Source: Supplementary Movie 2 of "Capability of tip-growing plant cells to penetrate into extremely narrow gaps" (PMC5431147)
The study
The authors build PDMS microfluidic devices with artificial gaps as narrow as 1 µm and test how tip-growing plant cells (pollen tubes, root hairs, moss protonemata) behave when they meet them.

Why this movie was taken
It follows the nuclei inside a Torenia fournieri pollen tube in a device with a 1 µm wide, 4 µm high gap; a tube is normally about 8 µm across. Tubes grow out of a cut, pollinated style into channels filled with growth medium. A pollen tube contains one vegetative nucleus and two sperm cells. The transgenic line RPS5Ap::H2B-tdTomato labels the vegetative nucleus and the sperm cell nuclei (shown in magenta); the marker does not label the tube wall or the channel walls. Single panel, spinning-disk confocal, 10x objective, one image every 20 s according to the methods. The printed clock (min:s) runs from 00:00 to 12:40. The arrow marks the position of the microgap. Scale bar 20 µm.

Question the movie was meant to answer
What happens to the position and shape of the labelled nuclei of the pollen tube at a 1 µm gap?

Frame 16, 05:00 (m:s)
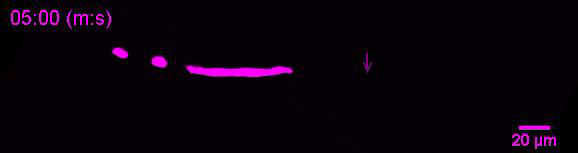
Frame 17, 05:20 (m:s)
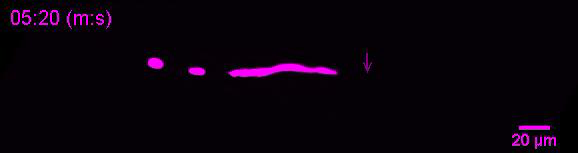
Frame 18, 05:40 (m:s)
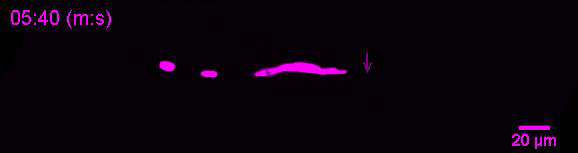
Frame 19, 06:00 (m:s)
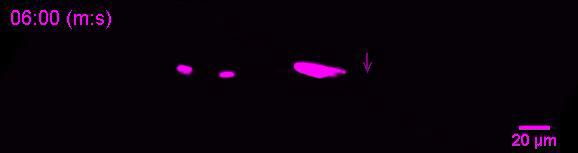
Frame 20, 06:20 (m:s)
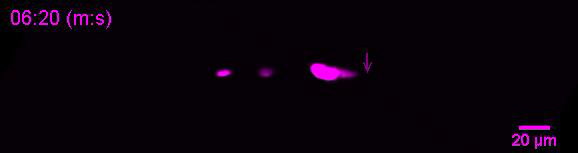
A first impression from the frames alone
The stretched vegetative nucleus collapses to less than half its length before any chromatin is visible in the gap. Seen: the vegetative nucleus runs at a steady length of about 70 µm, then shortens to about 58 and 33 µm in 40 s and thickens to a blunt spindle. Its front sits about 13 µm short of the gap while its rear keeps moving at close to run speed. It later stretches again to about 105 µm. Inference: the long in-transit shape may be held by tension at the front. When the front stops, stored elastic strain or continued push from behind closes the nucleus up. If recoil is right, nuclear length would act as a live readout of pulling force. The sperm also slow at 05:40, so a tube-wide transport pause that happened to coincide with the gap is not excluded.

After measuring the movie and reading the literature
Pollen nucleus shortens just before a narrow gap
In one filmed pollen tube, a long thin nucleus bunched up to less than half its length just ahead of a one-micrometre gap; the authors already report this rounding in all seven of their tubes, and what causes it remains untested.

The cause cannot be decided: the tests that would separate tension release from bunching (cytoskeletal drugs, an envelope marker, second-scale imaging, stops in a plain channel) are absent, and only one nucleus is shown.

What is seen is clear. Between 05:20 and 06:00 the vegetative nucleus falls from 72 to 36 µm, and to 32 µm at 06:20, with its front still 13 to 6 µm from the gap. The halving holds at thresholds from 12 to 200, and low thresholds that do reveal dim chromatin later show no missing tail. One check is weaker than I first thought: the channel is 4 µm high, so a 10 µm wide nucleus is not round, and constant volume is not shown. Saturation rules out an intensity check.

The paper already reports this. It says the rod-shaped nucleus "became rounded when it encountered the gap" in all seven tubes, and Figure 2 brackets the short nucleus in this very frame.

What may be added is timing, in this tube only. The front drops to 19 and then 0 µm/min while the rear continues at 50 and 77. The sperm do not push: the space behind the nucleus widens from about 13 to 37 µm before contact. Yet both sperm, 90–137 µm behind the gap, slow to 23–34 µm/min in the same intervals, then recover to 75. A tube-wide slowdown is therefore a likely contributor. "Before the gap" is probably not "unconstrained": in the companion movie a funnel is only about a tube width across at 13 µm. The walls are invisible here, so this is inference.

The reader's recoil idea is possible but has no direct support. The rear never exceeds its run speed, though 20 s sampling could miss a snap. The idea that length reads out pulling force fares no better. Length does rise with speed over frames 9–17, but these are few, autocorrelated points, and the early short nucleus lies in an entrance region of unknown geometry, perhaps overlapped by a sperm cell. During passage the relation breaks: the nucleus is about 100 µm long at 45–49 µm/min, longer than the 72 µm it had at 83, and it stretches while its midpoint is stationary.

The nearest outside result is in Podospora, whose male nuclei often slacken before a septal pore and then stretch through. In pollen, rounder nuclei without WIT linkers, and contraction after actin loss in Lilium, already suggest that the long shape depends on force.

Verdict: real, already published, mechanism open.

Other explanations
1. Release of front tension (the reader's recoil): 0.25 as main cause. For: actin depolymerisation contracts the elongated Lilium VN (as cited); wit12 nuclei are rounder, possibly from reduced force. Against: the rear never exceeds its run speed (50, 77 vs about 81 µm/min), so no snap is seen; 20 s sampling could miss one.
2. Tube-wide transport slowdown: 0.4 as a contributor, not exclusive. For: 2 of 2 sperm, 90–137 µm behind the gap, fall from 68–73 to 23–24 and 33–34 µm/min, then resume at 75; sperm also pause beyond the gap around 11:00–11:40 with no obvious shape change. Against: the VN rear moves at 77 while sperm move at 33–34, so not everything slows.
3. Sperm pushing from behind: 0.03. The space between anterior sperm and VN rear widens from about 13 to 37 µm during the collapse, then closes to about 24.
4. Length reads out transport speed: 0.2. For: mean length vs midpoint speed, rho 0.79 (8 steps, frames 9–17), 0.69 over all 20 steps. Against: successive points of one nucleus are autocorrelated and length change equals front minus rear displacement; with the sperm clearly separate before the collapse only 4 steps remain (p=0.20); during passage it is 94–105 µm at 45–49 µm/min but was 72 µm at 83; it lengthens 50 to 57 µm while its midpoint is stationary (frames 23–24).
5. Focus or threshold artefact: 0.05 for the halving; it holds across thresholds.

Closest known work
PMC5431147 (source, opened): same event, same movie, stated n=7. New here: only the front/rear/sperm timing in this one tube.
PMC13556228 (opened, passages): Podospora male nuclei often pause before septa, slacken, then stretch through; faster when stretched; microtubule-dependent. Nearest outside case; fungus, with motor evidence that is lacking here.
PMC7529407 (opened, passages): wit12 VN rounder, possibly reduced force; cites Lilium VN contraction on F-actin loss. Same tension idea, no gap.
PMC3982112 (opened, passages): review citing the same Lilium contraction.
PMC11211427 (opened, passages): VN motion depends on microtubules, kinesin and streaming; VN deformation suggested when sperm and VN motion mismatch.
PMC7921805 (opened, passages): sperm pause and move independently of the VN.
PMC8222917 (opened, passages): review; VN is elongated in the tube.
PMC6775453, PMC6627020 (not opened, abstracts only): stretched oomycete nuclei; nuclear recoil in confined animal cells.

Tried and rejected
Dim tail: rejected. Repeated or spliced frames: only blank frames 40–42 are near-duplicates. Sperm pushing: rejected. Intensity as mass check: unusable, saturated. Round-section volume as conservation check: withdrawn, channel only 4 µm high. Calling frames 9–17 a straight channel: withdrawn. Frames 10–11 lie about 180–230 µm before the gap, whereas Movie 1's channel narrows from its entrance only about 105 µm before the gap and Fig 1b shows converging entrances; depth also changes from 11 to 4 µm somewhere in the device. The early short nucleus may thus be a response to geometry, a depth-related projection, or entry from deeper focus, and the anterior sperm may overlap it. Nuclei in Movie 1: dark bodies could not be identified. First run of the threshold test used a wrong crop and failed; rerun in a check. Six searches (open-access titles and abstracts) gave no paper plotting VN length against speed, which does not show that none exists.

